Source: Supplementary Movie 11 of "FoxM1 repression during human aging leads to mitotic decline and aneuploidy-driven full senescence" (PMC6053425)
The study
The authors film dividing human dermal fibroblasts from donors of different ages, cultured at low passage, and study chromosome segregation, cell cycling and senescence.

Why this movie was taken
It is one of three single-cell examples in which a mother cell and its progeny are followed live, then fixed and stained. The cells are fibroblasts from an 87-year-old donor expressing H2B-GFP, which labels chromatin (shown in grey). Widefield imaging, 20x objective, one image every 5 min for 72 h. The asterisk marks the tracked cell; after division only one daughter is followed. The white line is the stitch between adjacent imaging fields. The clock should be hours:minutes and starts at a garbled '00:0-60', probably 60 min before time zero. The final image is the same area after fixation: SA-b-Gal activity (green), p21 (blue) and 53BP1 (red), used as senescence markers. The numbers 1-4 there are not explained. The scale bar has no printed length; the related figure gives 30 µm for movie frames and 15 µm for staining.

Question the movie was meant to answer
How does the marked cell divide, what does the followed daughter do afterwards, and how does it stain at the end?

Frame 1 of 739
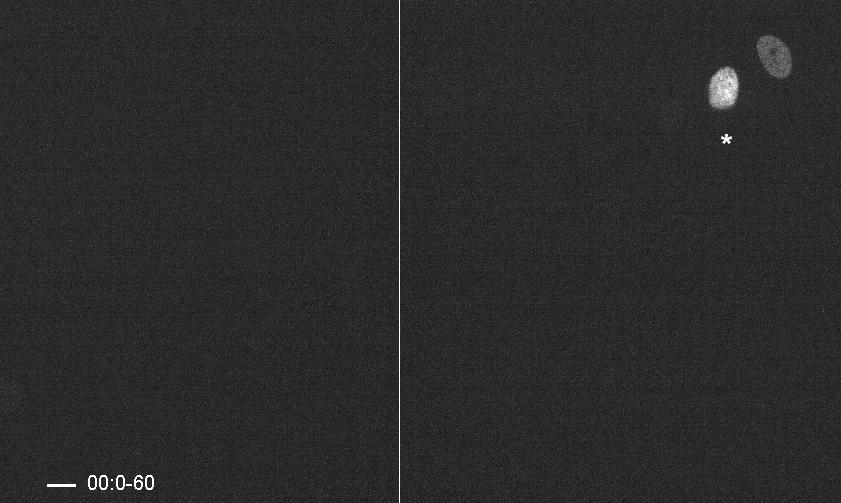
The marked cell is a dermal fibroblast from an 87-year-old donor, still in interphase or at most just entering prophase. Its H2B-GFP, a histone built into nucleosomes, fills one smooth oval nucleus with finely mottled chromatin, and no separate chromosomes are resolved. The neighbour's nucleus is also an intact oval, with small dark gaps that are probably nucleoli, where chromatin is sparse. The marked nucleus is much brighter, which could mean more reporter, replicated DNA or early compaction; one frame cannot separate these. Only chromatin is labelled, so the cell bodies, spindle and any non-expressing fibroblasts in the dark areas go unseen.

Normally a fibroblast that has copied its DNA condenses its chromosomes, dismantles the nuclear envelope and aligns the sister chromatids on a spindle. The spindle checkpoint delays anaphase until kinetochores are attached, although it can miss some faulty attachments. Chromosomes that lag can end up in micronuclei, and in other work missegregation can trigger p53–p21 arrest and senescence.

The clock apparently reads 60 min before time zero, so division is probably near. The experiment asks how faithfully this aged cell segregates its chromosomes, whether the followed daughter cycles again, and whether it ends with SA-β-Gal, p21 and 53BP1 staining that would suggest senescence.

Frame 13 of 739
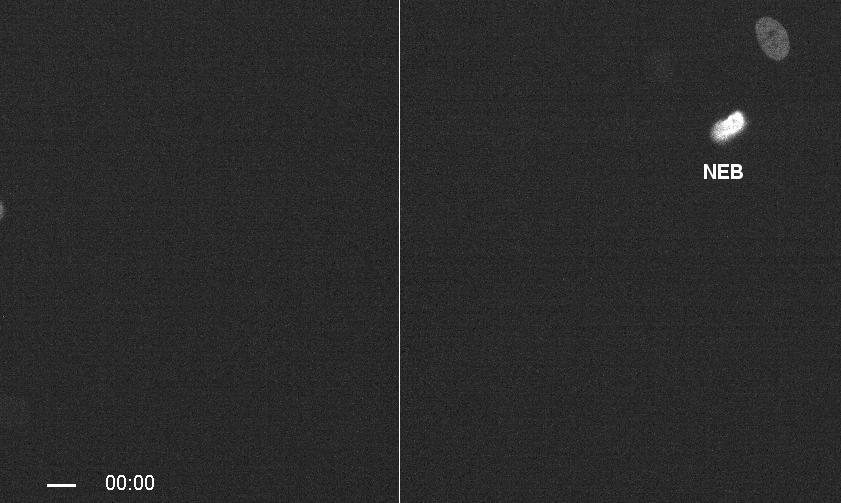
The marked fibroblast has entered mitosis. Its H2B-GFP chromatin has compacted into a short, dense, uneven mass, and the authors mark this as nuclear envelope breakdown (NEB), the clock's zero. For most of the hour the nucleus stays an intact oval while it drifts away from its neighbour. In the last 30 min it becomes notched and its chromatin coarser, which fits prophase condensation. The final collapse falls within the last 10 min. The notch could reflect microtubules pulling on the envelope, but neither is labelled.

In other cells, CDK1–cyclin B activates condensins and helps disassemble the lamina and nuclear pores, giving microtubules access to kinetochores. The sharp brightening here probably reflects the same histones packed into less space, helped by cell rounding. Because the nucleus was already bright 50 min before this, its early brightness was probably mostly reporter level or DNA content. The neighbour remains in interphase, so this entry is specific to the marked cell.

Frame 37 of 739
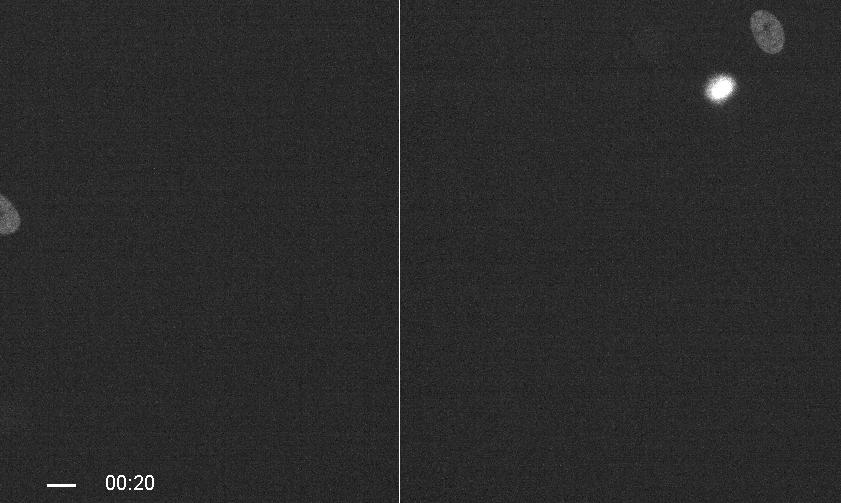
The marked fibroblast is now in prometaphase or metaphase, with no visible anaphase 20 min after NEB. Its notched, elongated chromatin has gathered into one smaller, rounded H2B-GFP mass with no separated sister sets. In other cells, this gathering comes from microtubules capturing kinetochores, while motors move chromosomes toward the spindle equator. The mass is saturated and blurred, so a plate seen end-on or tilted, a partly aligned ring or a few off-plate chromosomes would look much alike; alignment errors cannot be judged.

The whole mass has also shifted by nearly a nuclear length toward the neighbour, which itself moves much less. Chromosome congression alone would not carry all the chromatin so far; the cell has probably rounded up and retracted toward remaining adhesions, which would also lift chromatin out of focus. The spindle checkpoint is probably still holding back anaphase, a normal wait at this time. The neighbour stays in interphase.

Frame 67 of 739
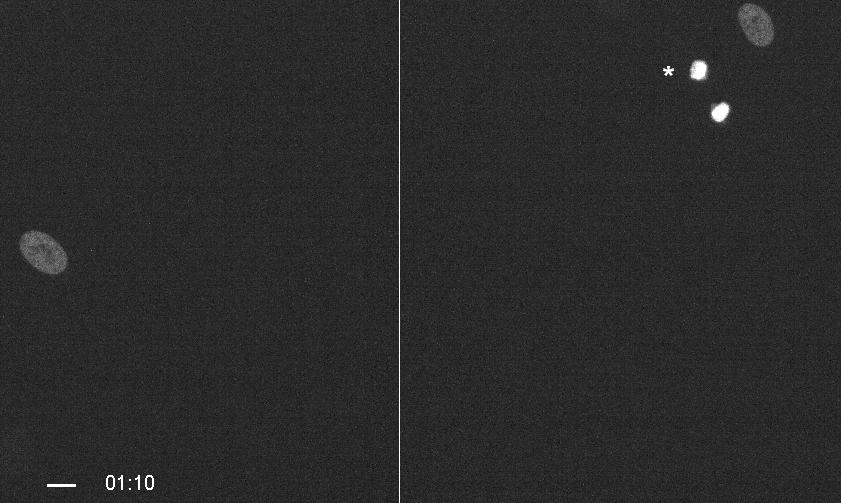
The marked fibroblast has satisfied or slipped past its spindle checkpoint and split its chromatids into two sets. The H2B-GFP mass is still single at 40 min after NEB, and the authors mark anaphase at 45 min. In the same study's films, two other mother cells from an 87-year-old donor take 30 min, and one neonatal fibroblast, on a different microscope, takes 21 min. This mitosis may therefore be somewhat prolonged, but so few cells cannot settle it. In other cells, APC/C then triggers cyclin B and securin destruction, and freed separase cuts cohesin.

At anaphase one set is sharp and its sister blurred, so the division axis was probably tilted off the dish. The followed daughter's set stays blurred at 50 min and comes into focus by 60 min, so it probably settles down after its sister. By 70 min both sets are compact, about a nuclear length apart, which fits late telophase. Cytokinesis is probable but unseen without a membrane label.

No chromatin bridge or separate laggard is visible. A faint fringe beside the unmarked daughter could be a small chromatin piece or blur, and saturation could hide others. The asterisk now follows the daughter nearer the neighbour. Another interphase fibroblast migrates in from the far side.

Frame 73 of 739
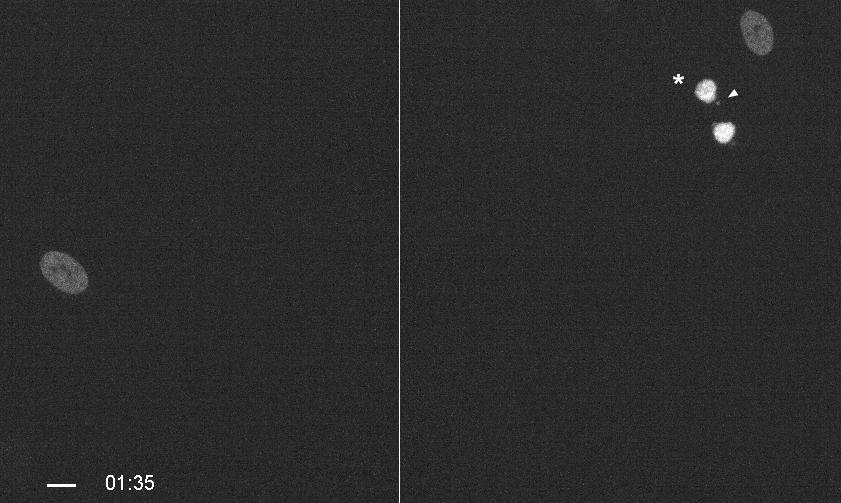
The two daughters are leaving mitosis and rebuilding interphase nuclei, and the followed one now appears to carry a micronucleus. Between 70 and 95 min both H2B-GFP masses swell into rounder, dimmer, mottled nuclei, the followed daughter's slightly ahead. In other cells, phosphatases undo CDK1 phosphorylation, a new envelope forms and nuclear import drives this swelling as chromatin loosens; the dimming probably reflects the same histones spread over more space.

The authors' arrowhead marks a tiny, faint dot just outside the followed nucleus, roughly on its sister-facing side, where a lagging chromosome would be left behind and wrapped in its own envelope. The dot becomes separable only at 95 min, so it was probably hidden in the nucleus's glare, and the earlier absence of a visible laggard does not show clean segregation. A chromosome fragment or a nuclear bud remains possible. A fainter dot recurs on the sister's outer side, so its segregation may also be imperfect. No p53 response can be read yet.

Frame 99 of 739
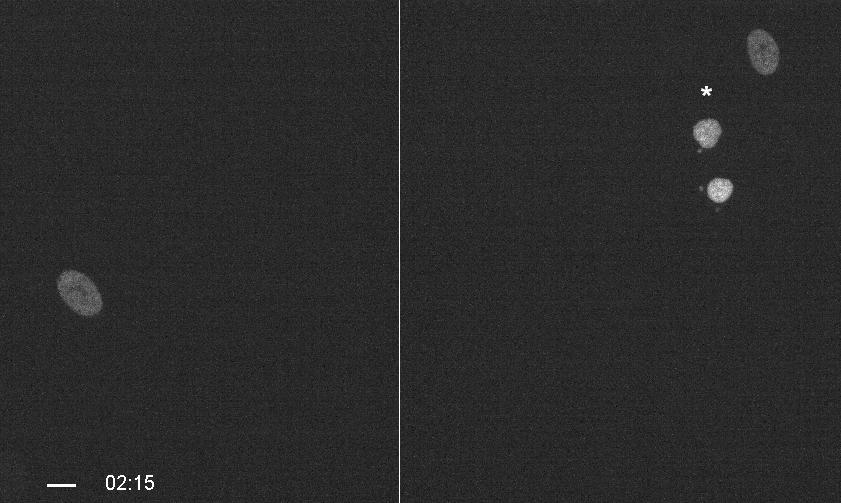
The daughters continue their G1 rebuild, and the chromatin left outside their nuclei now resolves as at least three separate bodies. Besides the followed daughter's dot, which persists after the arrowhead goes, the sister has two, one on its flank and one on its outer side; the first is probably the fringe noted at telophase. The dots sit clear of the nuclei and shift position around them, the sister's two in opposite directions. That argues against fixed buds or simple nuclear rotation and favours micronuclei carried in the cytoplasm. Several small bodies suggest more than one chromosome or fragment was missegregated, but H2B-GFP shows neither which, nor centromeres, nor envelopes.

Both main nuclei keep swelling and dimming over 40 min, with the sister still smaller and brighter. Their spacing stays level until 1 h 45 min, then grows by about a third, fitting daughters respreading and separating. Both bystander nuclei shift the same way by a smaller amount, so part of the pair's common displacement may be stage drift.

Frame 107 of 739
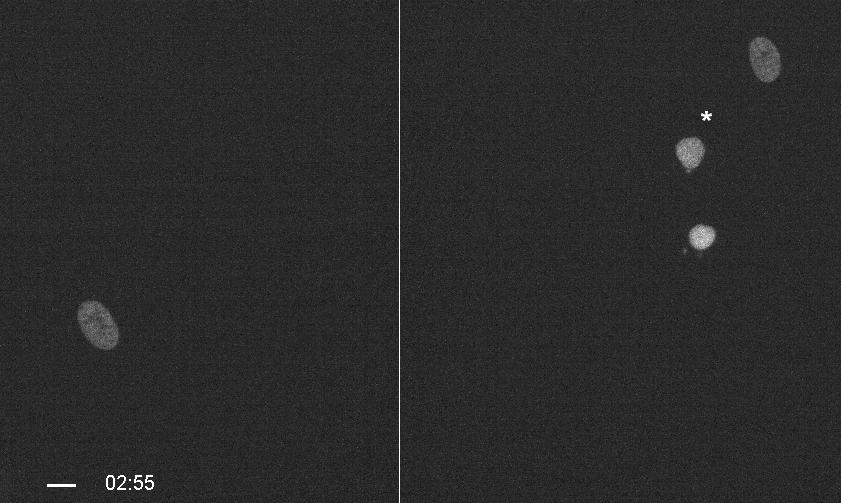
The daughters are mainly moving apart as they re-enter interphase, while nuclear rebuilding slows. Their spacing rises by more than half by 2 h 45 min, then eases back slightly, which suits cells respreading and pulling on any remaining intercellular bridge, though neither bridge nor cell edges are labelled. Most of the movement is the sister's; the neighbour shifts much less, so stage drift cannot explain it. The distant fibroblast keeps migrating, mostly across the pair's line rather than toward it.

The followed daughter's nucleus becomes teardrop-shaped, tapering toward its sister and the small extra body, which swings around to the tip and now nearly touches it. Cytoskeletal pull during spreading could draw out the still-soft nucleus, but a thin chromatin tether is also possible, so my earlier argument against a nuclear bud is weaker for this body. The sister's flank body clearly stays separate and shifts toward the cell's outer side; its fainter companion fades in and out, probably with focus. The followed body therefore persists in early G1, with no cell-cycle arrest yet readable.

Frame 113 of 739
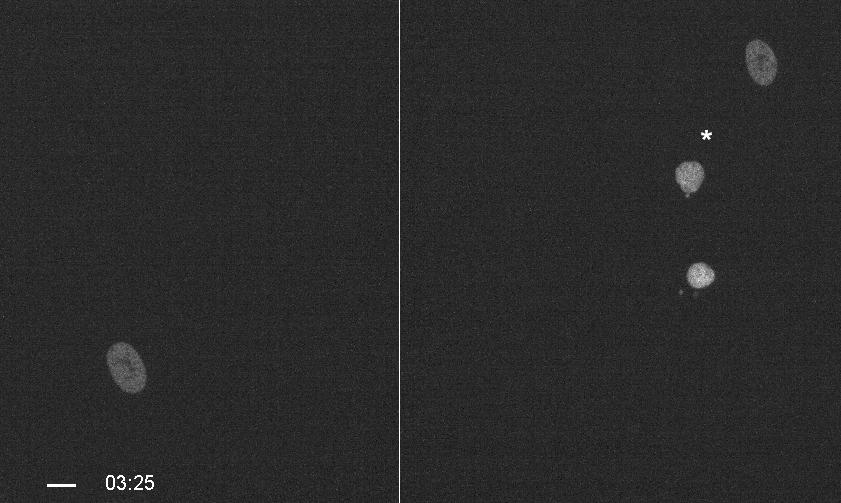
The daughters now travel together rather than simply pulling apart. Both nuclei move away from the nearest neighbour, with the sister leading and the followed daughter covering a little over half as far, so their spacing still grows by nearly a fifth, mostly in the first 10 min. That neighbour hardly moves, so stage drift cannot explain it. Both daughters pause and advance in step, which fits a remaining intercellular bridge towing the followed cell, but shared adhesion or independent migration in the same direction would look similar.

The followed nucleus keeps its taper toward the sister, along its path, with the small body riding at the tip. This persistence favours a body attached to or lodged against the nucleus, though a separate micronucleus carried alongside remains possible. The sister's two bodies stay separate and travel with its nucleus, confirming the fainter one as real chromatin. Both main nuclei change little in size or texture, so the rapid post-mitotic rebuilding has slowed; nothing yet indicates arrest. The distant fibroblast migrates about one nuclear length.

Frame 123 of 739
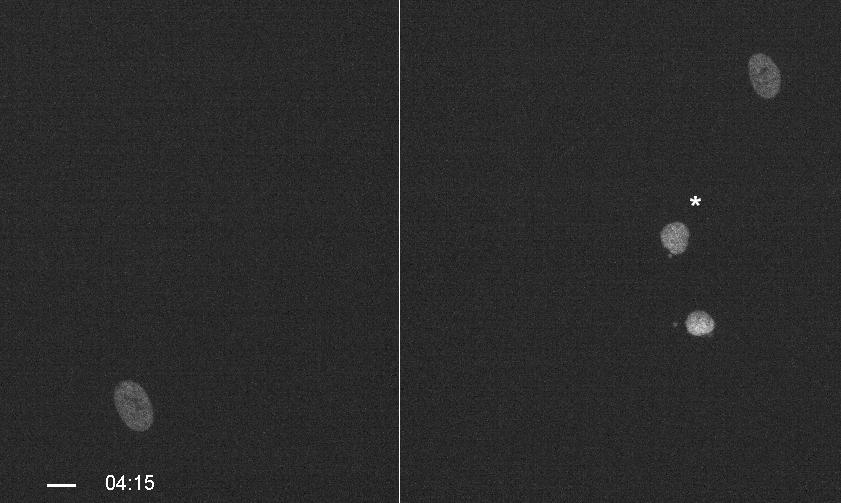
The daughters keep migrating together, but the followed cell now catches up. Over 50 min its nucleus travels about two nuclear lengths toward its sister's side. The sister covers about four-fifths of that and nearly stops in the last 10 min, so their spacing shrinks by about a tenth. This weakens the idea of passive towing and favours the followed cell's own actomyosin-driven migration, although recoil of a remaining bridge could contribute. The nearest neighbour shifts only slightly, so drift explains little.

The followed nucleus becomes rounder by 3 h 45 min, as if the force drawing out its tip had eased or the new lamina had stiffened. The small chromatin body stays against its surface, which suits a bud or a lodged micronucleus; a long stretched tether looks less likely. The sister's flank body swings around its nucleus while staying clear of it, strengthening the case for a free micronucleus, and its fainter companion becomes hard to separate from the nucleus. Both nuclei otherwise look like early G1 nuclei, and arrest cannot be read yet.

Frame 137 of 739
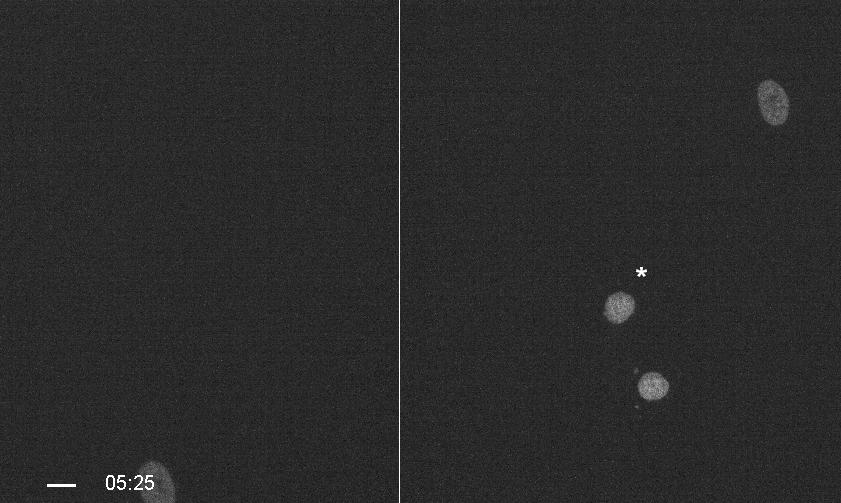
The daughters keep migrating as a loosely coupled pair, while the sister's nucleus catches up in its G1 rebuild. In 70 min the followed nucleus travels about two and a half nuclear lengths, and the sister slightly less. The sister steps ahead by 5 h 15 min and the followed cell then closes the gap in a quick advance. Alternating steps suit two self-driven cells sharing a bridge or adhesion better than simple towing. The nearest neighbour shifts a third as far, so some of the motion may be drift. The distant fibroblast is leaving the field rather than joining them.

The sister's nucleus rounds, swells and dims toward the followed one, as expected if its chromatin is still decondensing. Its fainter body reappears clear of the nucleus, opposite the flank body, so both are probably free micronuclei. The followed cell's body slides along the nuclear edge until it is barely a bump. It could be a bud rotating with its nucleus or a micronucleus now overlapping it; fusion cannot be inferred, nor can arrest.

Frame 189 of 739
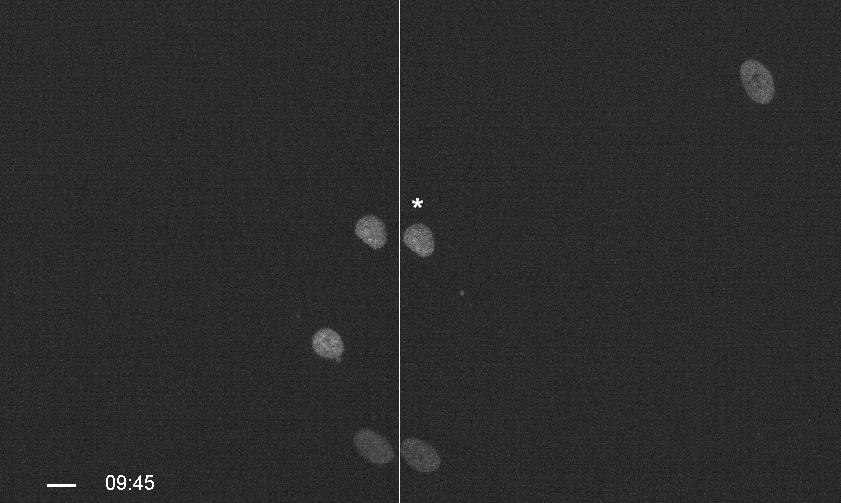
The followed daughter's small chromatin body now behaves as a free micronucleus, which corrects my leaning toward a bud. As the cell migrates, the body slides along the nuclear edge to the rear, emerges by 7 h 35 min, detaches by 8 h 25 min and then trails about two nuclear lengths behind. The nucleus is probably carried forward by actomyosin and microtubule motors, which hold a loose micronucleus less tightly; a chromatin thread too thin to detect is still possible.

The sister's flank body circles its nucleus and ends against it, while the fainter one stays well clear.

The daughters' spacing doubles by 7 h 35 min, then shrinks by a third, so each probably migrates under its own power. The paired nuclei beside the stitch are single cells imaged twice in overlapping fields, not new divisions. Both daughters keep intact interphase nuclei, probably in G1; arrest cannot be judged. A dim fibroblast enters behind the sister and takes a similar route but falls behind. Its nucleus is about two-fifths smaller than that of the fibroblast that left, so it is probably a different cell.

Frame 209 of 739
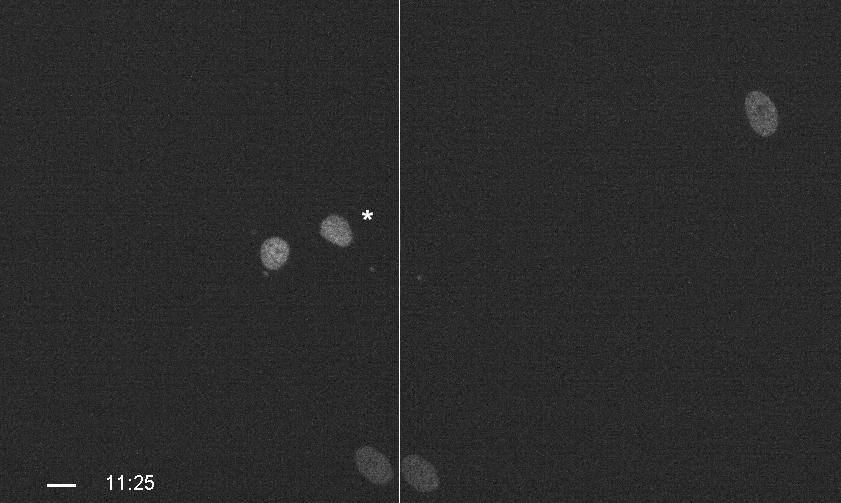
The two daughters come back together in early interphase, mainly because the sister migrates. The sister's nucleus travels about three nuclear lengths and the followed one only about one. Their spacing nearly halves in the first 50 min, then holds near two nuclear lengths as both move the same way. Each probably pulls itself along by actomyosin contraction and adhesion; renewed contact may limit their approach, but cell edges are unlabelled.

The followed cell's micronucleus moves with it, and its gap from the nucleus narrows by about a fifth. That supports a body retained in the trailing cytoplasm rather than debris left on the dish. The two dots now flanking the stitch are this single micronucleus imaged twice. The sister's flank body shifts along the rear of its nucleus and separates, while the fainter body stays ahead, which fits two free micronuclei. Both main nuclei remain intact with little change in size, so neither arrest nor cell-cycle progression is readable. The dim fibroblast stays behind and falls further from the sister.

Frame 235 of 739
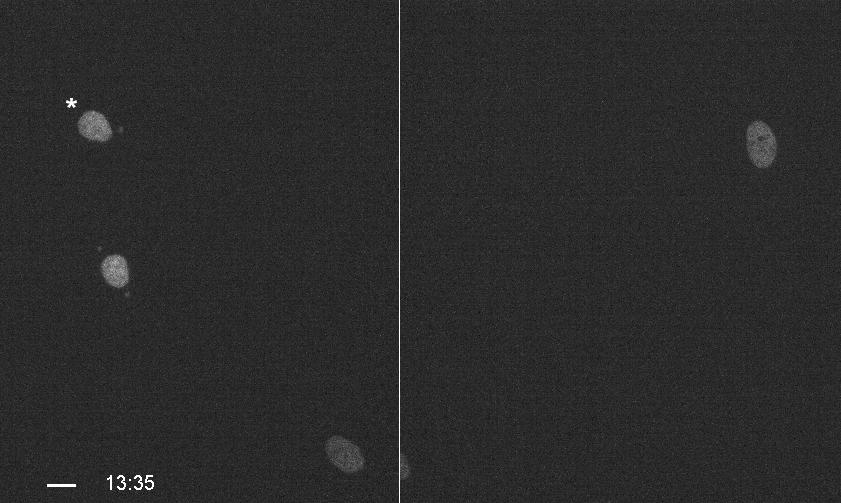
The followed daughter makes a fast migratory surge past its sister. It closes to about one and a third nuclear lengths at 12 h 5 min, travels about four and a half nuclear lengths in the next 40 min, then nearly stops. The sister moves the same general way until 12 h 45 min, then halts, leaving the pair about four nuclear lengths apart. The other nuclei barely shift, so drift cannot explain this. Closeness evidently did not cap their approach, as I suggested earlier; the divergence after meeting could be contact repulsion.

Just before the surge the followed nucleus looks briefly narrower and brighter, perhaps squeezed or tilted by contractile force, and it soon regains its shape. Its micronucleus trails more than a nuclear length behind until 12 h 25 min, then sits close behind it by 12 h 45 min, probably drawn in as the cell's rear detached and retracted. The sister keeps both its bodies. Both main nuclei remain in interphase, so migration continues normally, but cell-cycle fate is still unreadable.

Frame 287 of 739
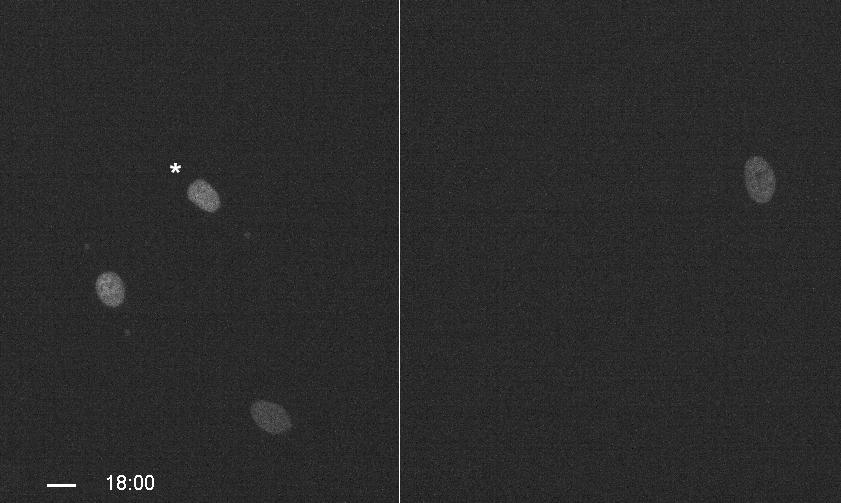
The followed daughter reverses its polarity and migrates back toward the sister's side, so its former rear becomes its front. Its nucleus edges away until 14:25, turns, then from about 15:05 advances steadily, ending about three and a half nuclear lengths from its start and slightly elongated along its path. The micronucleus now leads. It need not trail the nucleus, as my earlier explanation implied, and probably marks cytoplasm that became the leading side.

The micronucleus's distance from the nucleus roughly doubles. The sister barely moves, yet its two bodies, on opposite sides of its nucleus, also slip outward to nearly twice their distance. This suggests both daughters are stretching into long, bipolar fibroblasts, with micronuclei carried in the extending cytoplasm, although motor-driven transport along microtubules is possible and cell edges are unlabelled.

The distant neighbour shifts by about one nuclear length, so some displacement may be drift. The dim fibroblast migrates toward the pair. At 18 h after NEB both daughters remain in interphase; G1, S phase and arrest would look alike.

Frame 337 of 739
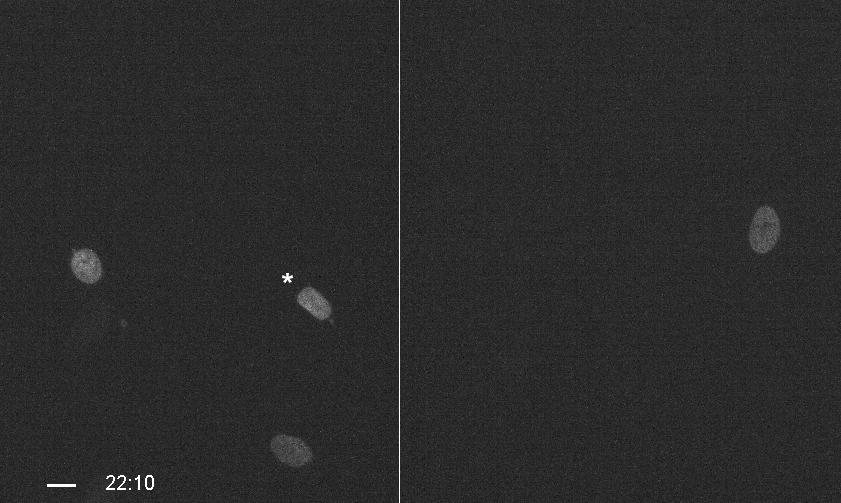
The followed daughter keeps migrating the way it turned, now past its sister and away from it. Its nucleus travels about four nuclear lengths, fastest from 19:30 to 20:50, and becomes narrower along its path, probably under traction. Its micronucleus advances more steadily, so the nucleus catches up until only a small gap remains. That suits a nucleus being hauled into a protrusion extended earlier, with the micronucleus marking the cytoplasm ahead.

The sister hardly progresses until 20:50, then moves about one nuclear length the opposite way. Its two micronuclei stay roughly equally spaced while the nucleus goes from midway between them to touching one, as if it repositioned within an extended cell. A very faint patch, probably the nucleus of a low-expressing fibroblast, comes up behind the sister, whose late departure could be contact repulsion.

Both other neighbours shift by up to about one nuclear length in the followed cell's general direction, so drift may contribute. At 22 h the daughters remain in interphase without obvious nuclear growth; their cell-cycle stage is unreadable.

